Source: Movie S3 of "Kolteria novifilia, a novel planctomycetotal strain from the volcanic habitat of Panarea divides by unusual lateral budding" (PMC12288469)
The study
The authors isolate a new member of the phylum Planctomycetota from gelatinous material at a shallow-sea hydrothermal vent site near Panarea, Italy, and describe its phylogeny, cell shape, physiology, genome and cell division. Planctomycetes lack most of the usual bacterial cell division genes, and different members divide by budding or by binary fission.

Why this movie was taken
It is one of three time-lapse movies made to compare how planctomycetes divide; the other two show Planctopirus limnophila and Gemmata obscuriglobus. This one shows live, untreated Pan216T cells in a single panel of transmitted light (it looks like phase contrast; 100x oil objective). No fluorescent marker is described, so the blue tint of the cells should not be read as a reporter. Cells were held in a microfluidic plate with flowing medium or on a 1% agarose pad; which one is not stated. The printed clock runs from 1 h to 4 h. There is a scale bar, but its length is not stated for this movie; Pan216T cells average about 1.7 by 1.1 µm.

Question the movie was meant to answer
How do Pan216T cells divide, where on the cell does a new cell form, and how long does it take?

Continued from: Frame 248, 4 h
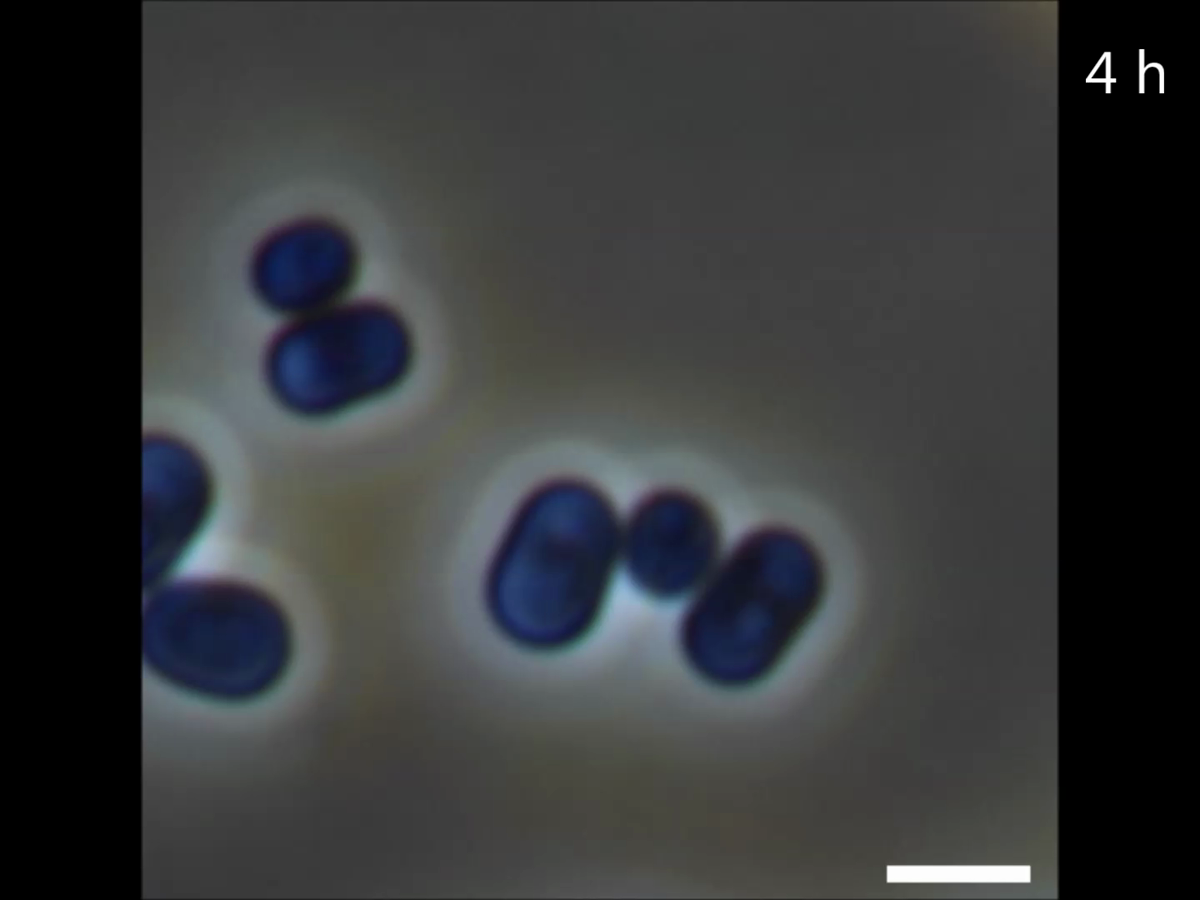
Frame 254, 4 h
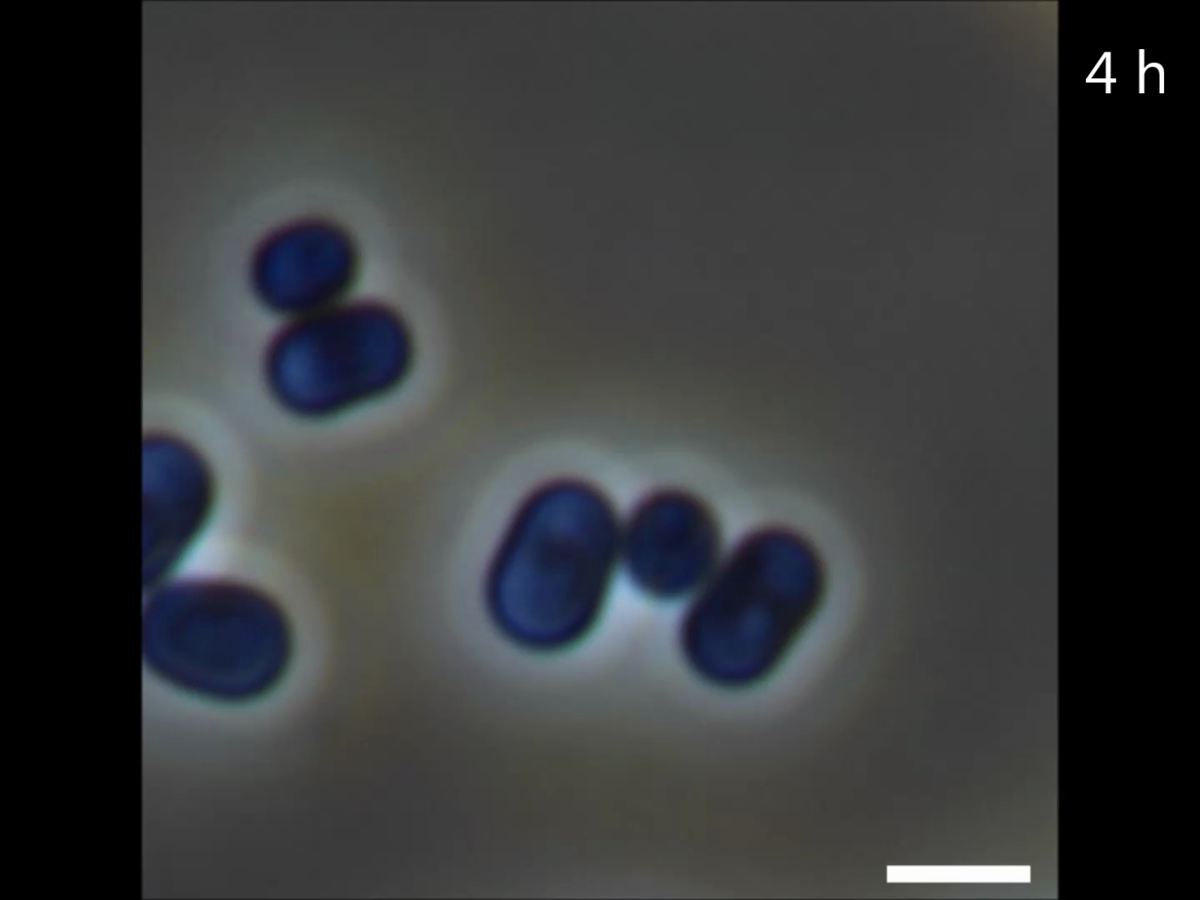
The cells do not visibly change over this interval: both daughters keep their size and position against their mothers, no flank shows a new bud, and no rod pinches at its middle. The interval spans only about five minutes, too short to reveal slow growth, so it does not show that growth has stopped.

The stillness does not tell us whether the necks have sealed. The first daughter lies against both her mother and the inner rod, so contact alone cannot prove a living connection; she could be sealed off and simply held between them.

The movie therefore supports lateral budding at mid-cell in two mothers, each daughter approaching final size in a little over an hour and each mother giving up about a third of her volume as the bud fills. It leaves open when DNA enters the bud, when the cytoplasm is divided and when the daughter is released. The machinery that selects the flank site without FtsZ is also invisible here.

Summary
Pan216T cells multiply here by lateral budding: a mother pushes out a small daughter from her flank at mid-cell and survives as a smaller rod. The visible rods start smooth. A speck appears on one flank a little past the middle of the 1 h period, is a bud nearly half the mother's width by 2 h and approaches her width by 3 h. The isolated cell repeats this about an hour later: a speck just past the middle of the 2 h period, a round bud on a narrow junction at 3 h and an oval daughter at 4 h. The mother probably directs envelope growth to one patch, with turgor driving it outward. As her bud fills, each mother becomes shorter and narrower and loses about a third of her estimated volume, roughly what the daughter gains. Most of the filling is therefore probably transferred cytoplasm, with synthesis supplying chiefly the daughter's envelope. Growth then slows, and both daughters still touch their mothers at the end. The inner rod never buds, so the cells are unsynchronised.

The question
The movie answers the question partly. It clearly shows how and where a new cell forms: by budding from the flank, within a few percent of mid-length, in two mothers, with no polar bud or mid-cell fission in any fully visible cell. The companion Planctopirus limnophila movie shows buds at a pole instead. Two events are few, but they agree. Speck to near-final size takes about 70 minutes in both, assuming evenly spaced images within each clock hour. The length of a complete division is unknown, since neither daughter visibly separates, neck closure cannot be resolved and no mother starts a second bud. In Gemmata obscuriglobus, the bud stays attached for about 4 hours after reaching mother size, and the mother waits 2 to 4 hours after release before budding again (PMC2656463), so a movie this short could easily miss both steps.

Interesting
Mother and daughter nearly share a fixed volume during filling. The inner rod does not shrink comparably, and a P. limnophila mother also loses about a third while her polar bud fills, so I am fairly confident of the loss; the match depends on assuming round cross-sections. The first mother then regains about a tenth by the end, more than the inner rod grows, so recovery before the next bud is moderately supported. Volume measurements over several cycles, with photobleaching of a cytoplasmic fluorescent protein to test neck closure, would check transfer.

The second daughter's long axis lies nearly parallel to her mother's, so she meets her by the flank. The first daughter is rounder and lies oblique to her mother, between two rods. Whether a daughter sets her poles relative to the mother while attached is therefore open. Pulsed fluorescent D-amino acids in uncrowded pairs could map wall growth.

A dark zone deepens at bud level in both mothers, but some dark band was present in all three rods before any bud, and the inner rod keeps one without budding. It may be rearranged nucleoid, an early stage of site selection, or unrelated optics; I am unsure. Live DNA staining, followed until the inner rod buds, would separate these.

